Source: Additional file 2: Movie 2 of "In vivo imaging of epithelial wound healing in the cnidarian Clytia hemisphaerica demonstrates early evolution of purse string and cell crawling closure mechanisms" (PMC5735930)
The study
The authors wound the single layer of flat epithelial cells covering the upper surface of the bell (exumbrella) in live 2–3 week old medusae, and film how the gap changes. Wounds arise from handling or from gentle abrasion with a drawn glass pipette; animals are then relaxed in tricaine and mounted under a cover slip.

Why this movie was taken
It is part of the basic description of wounds in untreated animals. It is a single-panel, grey-scale DIC time lapse with no fluorescent marker; DIC shows cell outlines and nuclei. The cells are roughly hexagonal, about 50 µm across, and lie on a basement membrane over transparent jelly (mesoglea). The paper identifies a small tear in the basement membrane at the upper left of the wound. Frames were taken every 12–13 s over 55 min; filming starts some time after wounding. Text labels added by the authors appear in the frames. Scale bar 50 µm (printed as "50 uM").

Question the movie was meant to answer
What do cells at the wound edge and cells further back do over time, and does the gap change in the same way everywhere along its edge?

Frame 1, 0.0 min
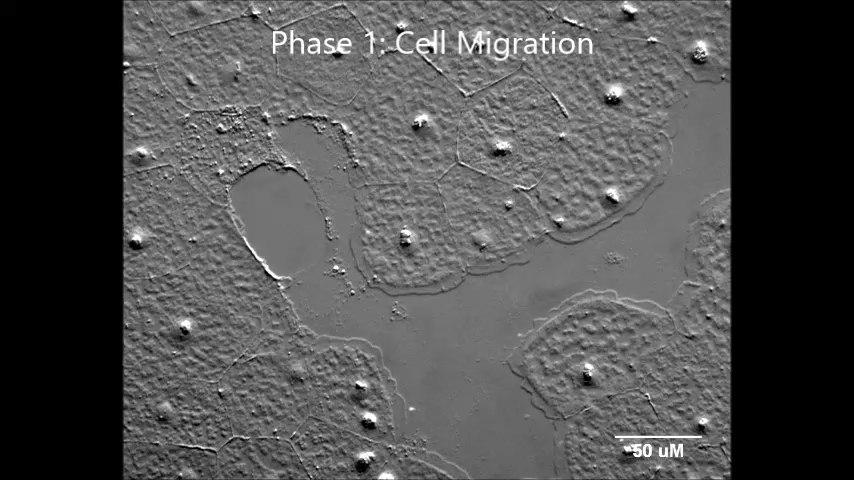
The exumbrellar epithelium is a single sheet of thin, roughly hexagonal cells that seals the medusa's bell. It rests on a basement membrane, with the transparent, nearly cell-free mesoglea beneath. Junctions hold neighbours together and normally keep the sheet continuous; here DIC shows them as fine lines between cells, with nuclei as raised bumps. Wounding has parted the sheet and exposed smooth matrix. In small Clytia wounds the sheet rips and its edges retract under their own tension, exposing basement membrane with very little cell death (PMC13329811), so this gap is probably mostly pulled-apart tissue rather than lost cells. The experiment asks how edge cells and the cells behind them cover it, and whether the state of the matrix matters.

Repair is already under way. Along much of the gap, the marginal cells have spread thin, smooth lamellipodia a few micrometres beyond their granular cell bodies, on opposing banks of the wound. In other epithelia, such sheets are pushed out by Arp2/3-driven actin polymerisation and grip the matrix through integrins; that is probably true here too. A single frame cannot show advance, but these protrusions fit the authors' "cell migration" label. Cells behind the edge remain joined to their neighbours.

The margin is not uniform. At the upper left, the oval opening is probably the basement membrane tear. The cells bordering it show a sharp, thick edge without a broad lamellipodium, perhaps because they lack substrate to crawl on. Granular remnants nearby are probably debris from damaged cells.

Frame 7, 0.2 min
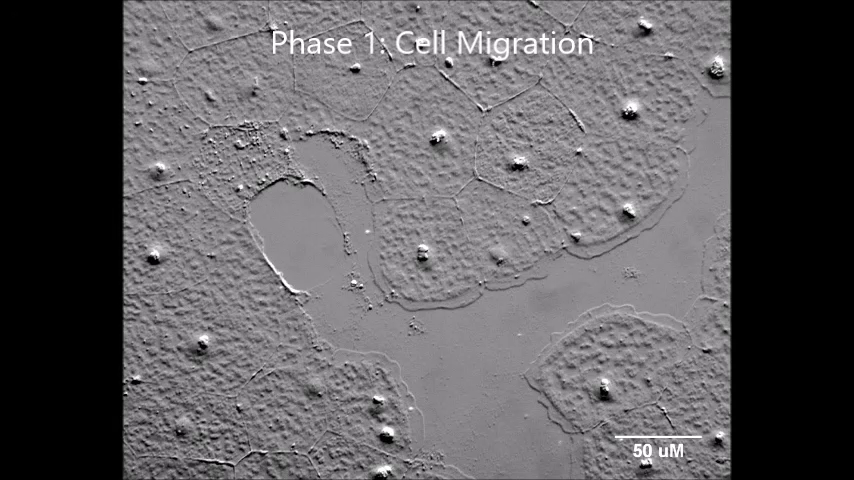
The marginal cells have not measurably advanced in these 12 seconds. Nuclei, junctions, both banks of the wound, the basement membrane tear and the debris lying on the exposed matrix all moved together by about 14 µm, so the animal or stage shifted and the cells did not crawl. Relative to that debris, the lamellipodia keep their position and width, and the tear keeps its size and sharp border. Even crawling at a few micrometres per minute would add less than a micrometre in this time, so the cells may still be migrating too slowly to register here.

The margin does show how the protrusions are organised. Each edge cell extends its own shallow, scalloped lamellipodium, with notches where neighbouring cells meet. The cells therefore probably control protrusion individually, while their junctions hold them together as a sheet. The cells behind them keep their shapes and contacts, with no sign of deformation yet.

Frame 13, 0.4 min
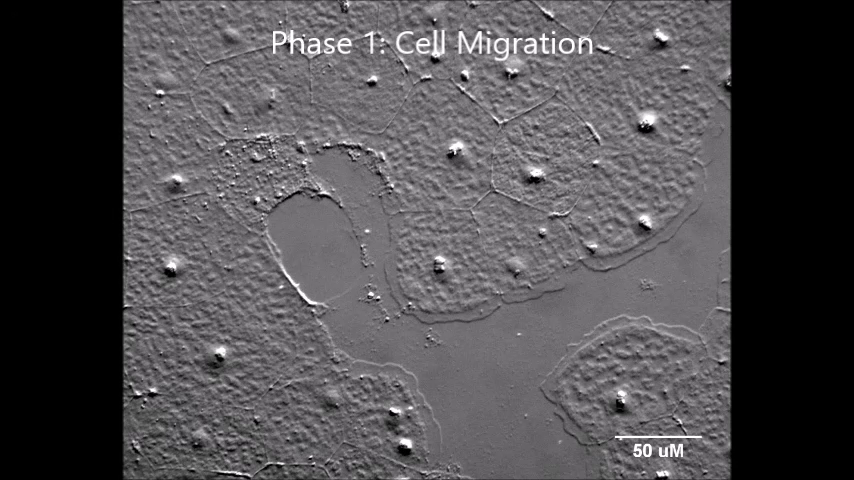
The repair front again holds still on this time scale. Nuclei, junctions, both wound banks, the tear and the debris on the exposed matrix all shift together by about 12 µm, so the whole specimen moved. Relative to the debris, no lamellipodium has measurably advanced or withdrawn, and the scallops and notches persist. The protrusions are therefore stable sheets over this interval, without large ruffles or collapses, which suits slow, adherent crawling. The cells behind keep their shapes, so neither stretching nor recoil is visible.

The tear also keeps its size and outline, giving no sign that it is being pulled open or closed. One refinement to the first note: epithelium directly borders only part of the tear. On the side facing the central wound, a strip of bare matrix about 15 µm wide separates it from a marginal cell that does carry a lamellipodium. This fits the guess that protrusion needs intact basement membrane, but does not test it until that cell reaches the tear.

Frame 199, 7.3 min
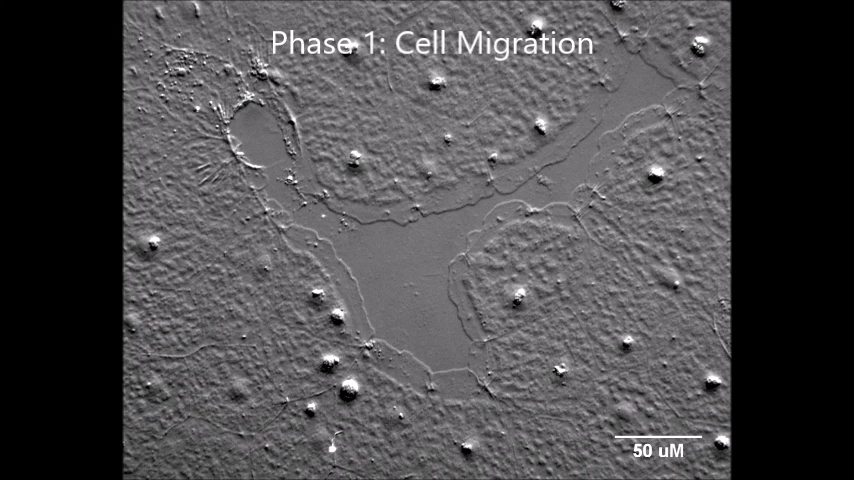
The marginal cells are now clearly crawling. The upper bank has advanced until its lamellipodia reach debris that lay up to 10 µm or so ahead of them, and many lamellipodia have broadened. Opposing banks have nearly met in the arm between the upper and right-hand cells, while the central gap stays wide. At several notches, lines converge on pinched points, probably because junctions there are pulled taut as neighbouring cells advance separately.

Nuclei behind the edge have also moved roughly 3–18% closer together, and debris clusters lying on the matrix about 10% closer. Part of the narrowing therefore probably reflects the underlying matrix or animal contracting, not crawling alone.

The tear behaves differently. It shrinks steadily from about 65 × 55 to 40 × 35 µm, and the bare pocket beside it narrows to a thin strip, yet no lamellipodium crosses its sharp border. Where the upper cell faces this pocket, its thin front thickens into a sharp ridge from about 6 minutes, while the same cell keeps a broad lamellipodium farther along the intact matrix. From about 4 minutes, radial folds appear in the bordering cells, as expected if tissue is drawn in and crowded around the opening. A contractile actomyosin cable could do this, as in other epithelia, but inward traction on the loose membrane is also possible.

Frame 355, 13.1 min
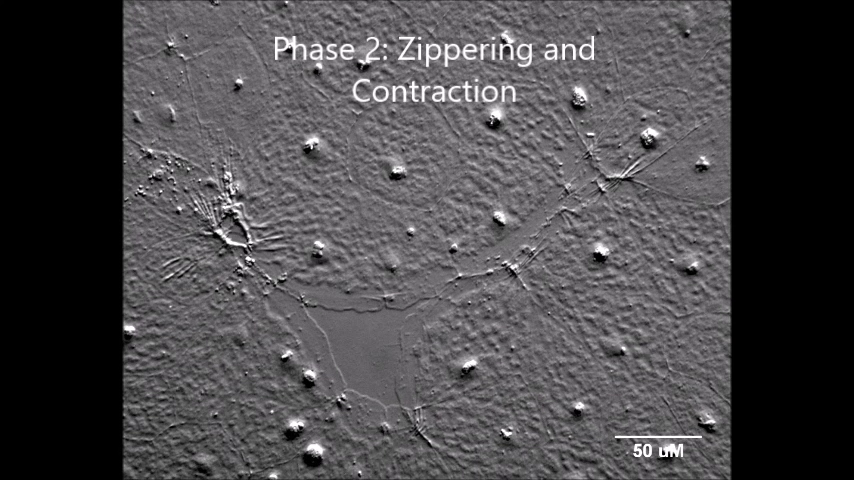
The marginal cells now close the gap mainly by joining. In the right-hand arm, opposing lamellipodia meet where the banks lay closest, and contact lengthens until nearly the whole arm is a seam. A second seam forms at the corner facing the tear, leaving a four-sided gap roughly 55 µm across. In fixed Clytia wounds, actin foci taken as new adherens junctions appear between neighbouring lamellipodia even before the banks meet (PMC13329811); DIC cannot show whether opposing cells here have built junctions or still overlap.

The cells behind are now involved. Folds fan into them from the arm's outer end and, by 13 min, from the lower corner, suggesting tension focused at these nodes. Nuclei across the wound come about 9–20% closer, but those within the upper bank only about 1–2%, and within the right-hand bank 0–10%. This argues against uniform shrinkage of the animal, raised earlier, and favours cells being pulled inward, perhaps by actomyosin, or local matrix contraction.

The tear narrows to about 15 µm with denser surrounding folds. By about 9–10 min the upper cell's margin lies against its rim as a thick ridge, and still no lamellipodium crosses the opening. This fits the idea that protrusion needs intact basement membrane; in other Clytia wounds, lamellipodia retract at damaged membrane and a contractile purse string closes the hole (PMC13329811).

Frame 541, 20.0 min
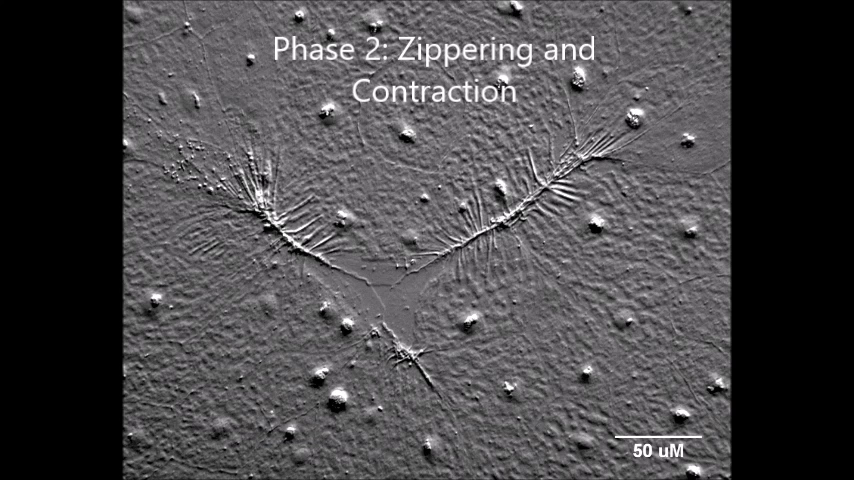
The sheet now closes by zippering from three directions while its joined margins contract. Seams lengthen inward from the right-hand arm, the tear and the lower corner, reducing the central gap from about 55 µm to a roughly three-sided opening 20–25 µm long. Where banks have met, the smooth lamellipodial band along the right arm disappears, the seam straightens, and cell bodies are drawn up to it.

Folds spread comb-like across both long seams, and flanking nuclei come about 10% closer along the seam, so tissue there is shortening and buckling. Folds I earlier attributed to focused tension may therefore partly be compression wrinkles. In contrast, some cells behind the gap lengthen toward it, with nuclei 4–9% farther apart. Pull along the margin, probably by actomyosin, explains both better than uniform shrinkage, though DIC cannot show the motor.

The tear has no resolvable opening by about 15 min; gathered folds remain and no lamellipodium was seen crossing it.

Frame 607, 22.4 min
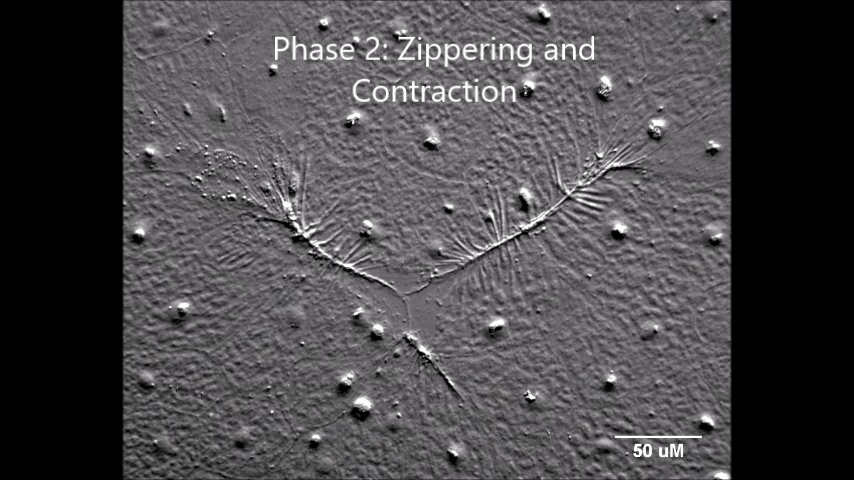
The marginal cells complete the cover: the three lamellipodial fronts meet in the centre. The fronts advance from the three corners until the last opening, about 15–20 µm across, narrows quickly and stops being resolvable between about 21 and 21.5 min. Three fine contact lines now join at one point, like an ordinary three-cell vertex, with a contact about 20 µm long running down to the lower seam. The smooth area left around this vertex is therefore probably overlapping or abutting lamellipodia, not bare matrix; DIC cannot show whether junctions have formed.

The older seams stay buckled while the centre is still joining. The seam from the former tear straightens toward the vertex, and coarse folds persist along both long seams, while the newest contacts remain thin and nearly fold-free. Nuclei flanking the centre come about 2–6% closer, whereas distant ones barely move, so the pull is local. Folding thus follows contact, suggesting that joined margins contract after they meet. Folds persist at the tear site.

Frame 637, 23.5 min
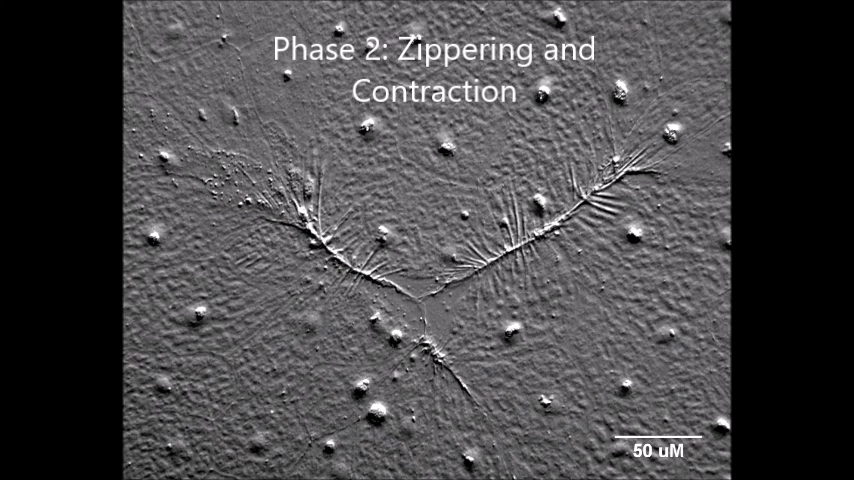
The epithelium is covered, and the newly joined margins now contract: folding extends along the seams toward the central vertex. Along the seam from the former tear, folds that lay mainly on the upper cell's side now also cross into the lower cell, and they reach closer to the vertex. The upper end of the lower seam bunches into short cross folds.

The vertical contact keeps its length at about 20–22 µm, within the uncertainty set by its bunched lower end, which thickens. Probably actomyosin along the joined edges shortens the older seams and buckles the thin cells alongside.

The three-cell vertex holds and no gap reopens, so the contacts already withstand this pull, though DIC cannot reveal their junctions. Flanking nuclei below come only about 2% closer and most others keep their spacing, so contraction remains local to the seams. Smooth lamellipodial zones persist around the vertex, the last area to fold.

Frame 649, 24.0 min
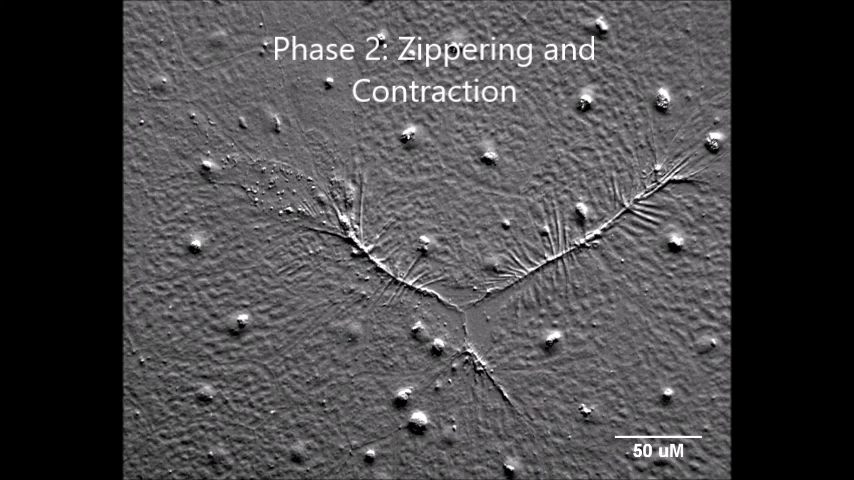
The closed epithelium holds its new arrangement over this half minute, with little measurable further contraction. Nuclei, seams and the remnants near the former tear all shift together by about 25 µm, so the specimen moved as a whole. Relative to one another, flanking nuclei keep their spacing to within about 1–2%, and the vertical contact keeps its length within measurement error. The three-cell vertex stays joined through this movement. The smooth lamellipodial zones around it also persist, so contraction along the seams has not yet drawn the granular cell bodies into the centre.

The fine folds in the cell below the tear-side seam fade and return within seconds, together with the small granules nearby, as focus changes. Their apparent strength from frame to frame is therefore partly focal, and the inward spread of folding in my last note should be read with that caution. The coarse folds along both long seams persist throughout, so the tissue there remains buckled, probably under sustained actomyosin tension along the joined margins.

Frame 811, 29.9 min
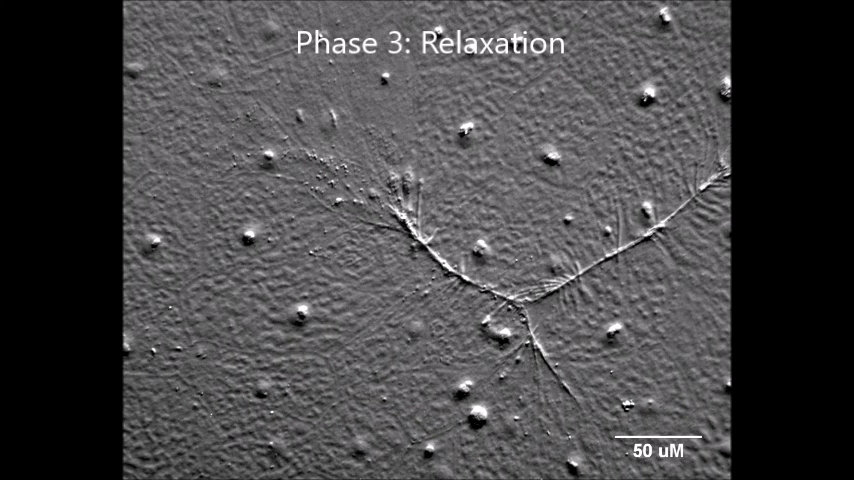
The epithelium begins to relax along its older seams while its youngest contacts are still tightening. The coarse comb-like folds thin out progressively along the right arm and tear-side seam, while the seams and nearby granules stay sharp, so this loss is not just focal. In the upper cells, nuclei flanking the two long seams move about 6% apart along the margin, partly reversing earlier shortening. Waning actomyosin tension, letting buckled cells spread elastically, would explain both, though DIC cannot show the motor.

The centre lags. From about 26 min, oblique folds along the right arm reach the three-cell vertex, and the smooth lamellipodial zones shrink as granular cell bodies draw in. Nuclei facing each other come about 11% closer across the tear-side seam and 4–8% closer across the vertex and right arm, so cells still pull in across the seams while lengthening along them. Contraction therefore probably follows contact age and then subsides.

No gap reopens. A few gathered folds persist at the former tear, perhaps because the basement membrane there remains puckered.

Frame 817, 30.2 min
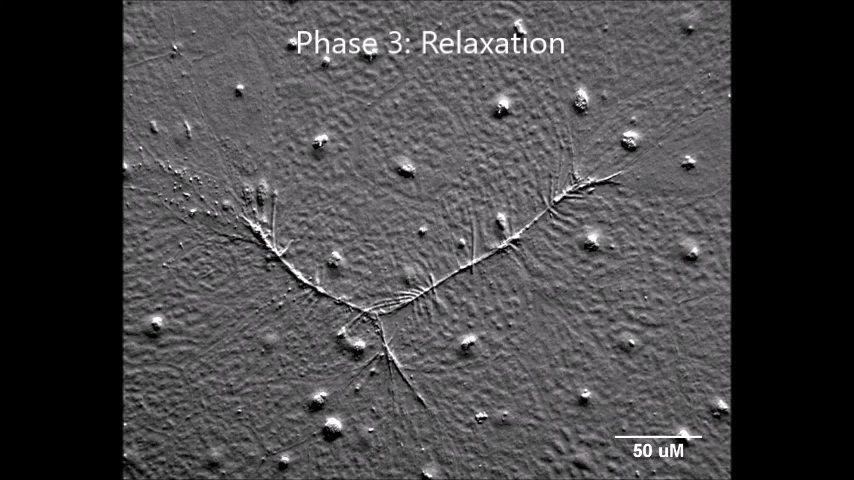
The closed epithelium neither relaxes nor contracts measurably over these 20 or so seconds. Nuclei, seams, vertex and the remnants beside the former tear all shift together by about 84 µm, with spacings unchanged to within about 1%, so the specimen moved as a whole. The oblique folds beside the three-cell vertex and the gathered folds at the tear keep their shape, and no contact opens.

The shift brings the right arm's outer end fully into view. The seam there ends about 160 µm from the vertex, without a visible gap, in a thickened, branched node. Long folds run from it into the upper cell, and finer lines fan into the cells beyond the seam. Tension probably still focuses here, although leftover buckling could look similar. This qualifies my last note: if this end joined before the centre, contact age alone does not set when folds disappear, and position along the seam probably matters too.

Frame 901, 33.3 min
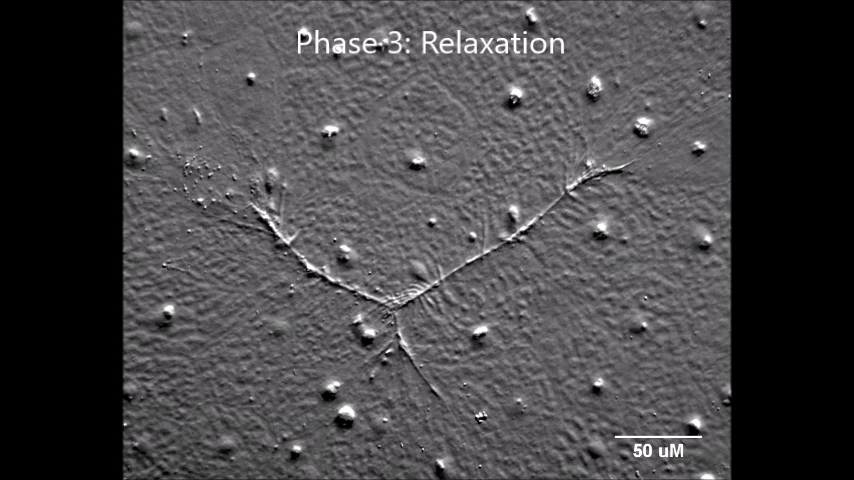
The margin keeps relaxing from its outer parts, while the three-cell vertex is still adjusting. At the outer end of the right arm, the branched node loosens into a smoother curve and the folds running from it into the upper cell weaken. Comb folds elsewhere along the arm also fade, although the seam stays sharp. Focus dims some fine lines, especially those fanning from the lower seam, so I would not count those as relaxation.

The vertex moves about 4 µm relative to the nearby nuclei, away from the former tear. The tear-side seam lengthens by roughly 10%, whereas the vertical contact shortens slightly. The oblique folds become more compact, and small arcs appear in the lower-left cell beside the vertex. Nuclei facing each other come 5–7% closer across the tear-side seam, about 2% per minute as before, and 2–4% closer across the right arm, so cells are still being drawn in across seams that are lengthening.

Probably actomyosin tension is falling unevenly, letting the older seam extend while the youngest contacts still pull. No gap reopens.

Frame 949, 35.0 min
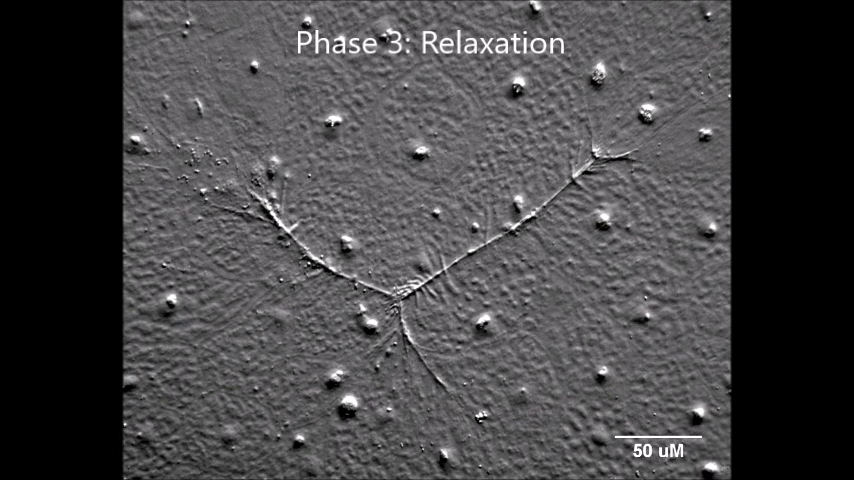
The epithelium stays closed and most of it is now nearly steady, but its outer right end is being reshaped. There, the smoothly curved seam draws up about 4–5 µm toward the upper cell until it meets the small branched point beside it. From about 33.9 min this makes a sharp node, with folds running into the upper cell and two fine branches outward. Nuclei on opposite sides of this end move 2–5% apart, so the surrounding cells are probably spreading back elastically and pulling on the joined margin. Renewed local contraction could also sharpen the node. Either way, this end of the seam can still concentrate tension after having loosened.

The centre holds: the three-cell vertex stays put relative to nearby nuclei, whose spacing across it changes by under 2%, so inward pull has almost stopped. Its oblique folds and the puckers at the former tear persist. Fan lines below the lower seam return as focus sharpens, confirming that they had not relaxed.

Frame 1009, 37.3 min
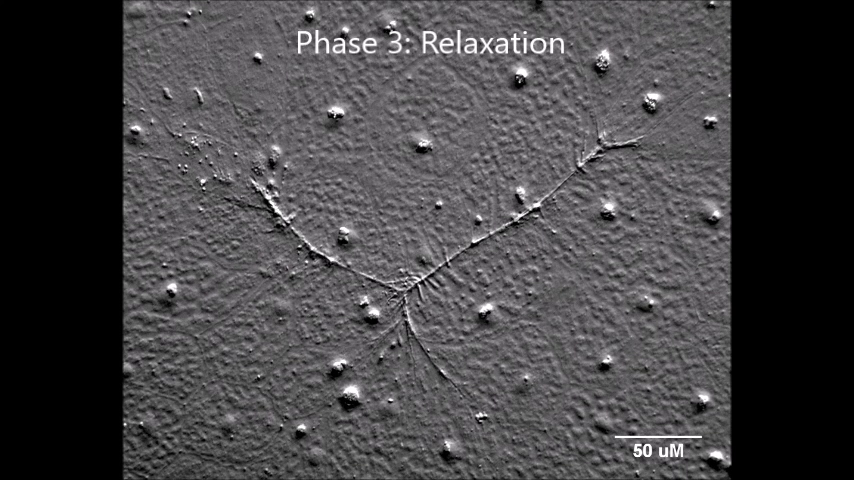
The closed epithelium continues to relax slowly and unevenly. Along the tear-side seam, the margin is still lengthening: a nucleus-like bump in the upper cell shifts steadily toward the former tear, ending up to about 10% farther from the three-cell vertex. A short cross fold on that seam fades over the last minute while the seam stays sharp. More widely, nuclei spread only 1–3% along the margin. Falling actomyosin tension, with buckled cells springing back, probably explains this, though outward pull from neighbouring cells would look similar.

The centre lags. Nuclei facing each other across the inner part of the right arm still come 2–4% closer, whereas those across the tear-side seam no longer do. The folds crowding the vertex persist, so some inward pull or leftover compression remains there. At the outer right end, the branched node holds and a second kink sharpens just inward of it, suggesting that tension is still carried at a few attachment points. No contact opens. The fan lines below the lower seam come and go with focus, so I read no change there.

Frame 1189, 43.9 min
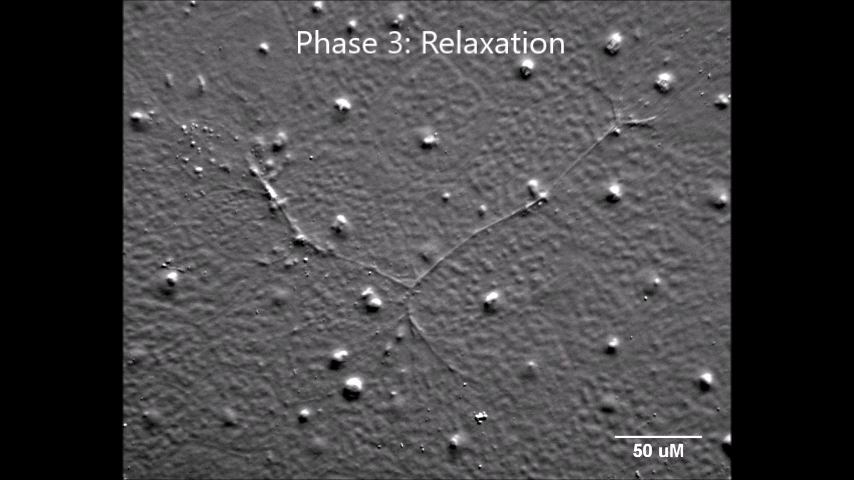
The relaxation now reaches the youngest contacts, so the centre that lagged behind catches up. The oblique folds crowding the three-cell vertex persist to about 39.5 min, weaken by 40.6 and are nearly gone by 41.7, while the seam is still fairly sharp; later softening of focus cannot account for this loss.

The margin lengthens as it smooths: the right arm gains about 6% and the tear-side seam roughly 10%, and upper-cell nuclei spread about 4–9% along the margin. Nuclei facing each other across the middle of the right arm come about 10% closer, but those near the centre only 1–2%, and those across the tear-side seam move 2–6% apart. The cells therefore extend along the margin while the narrowing across it becomes confined to part of the right arm. Falling actomyosin tension with elastic unfolding probably explains this, though outward pull by neighbours would add to it.

The second kink near the outer node straightens by about 42 min, so it was a transient attachment point. The node now resembles an ordinary branched junction. Some puckering remains near the former tear, and no contact opens.

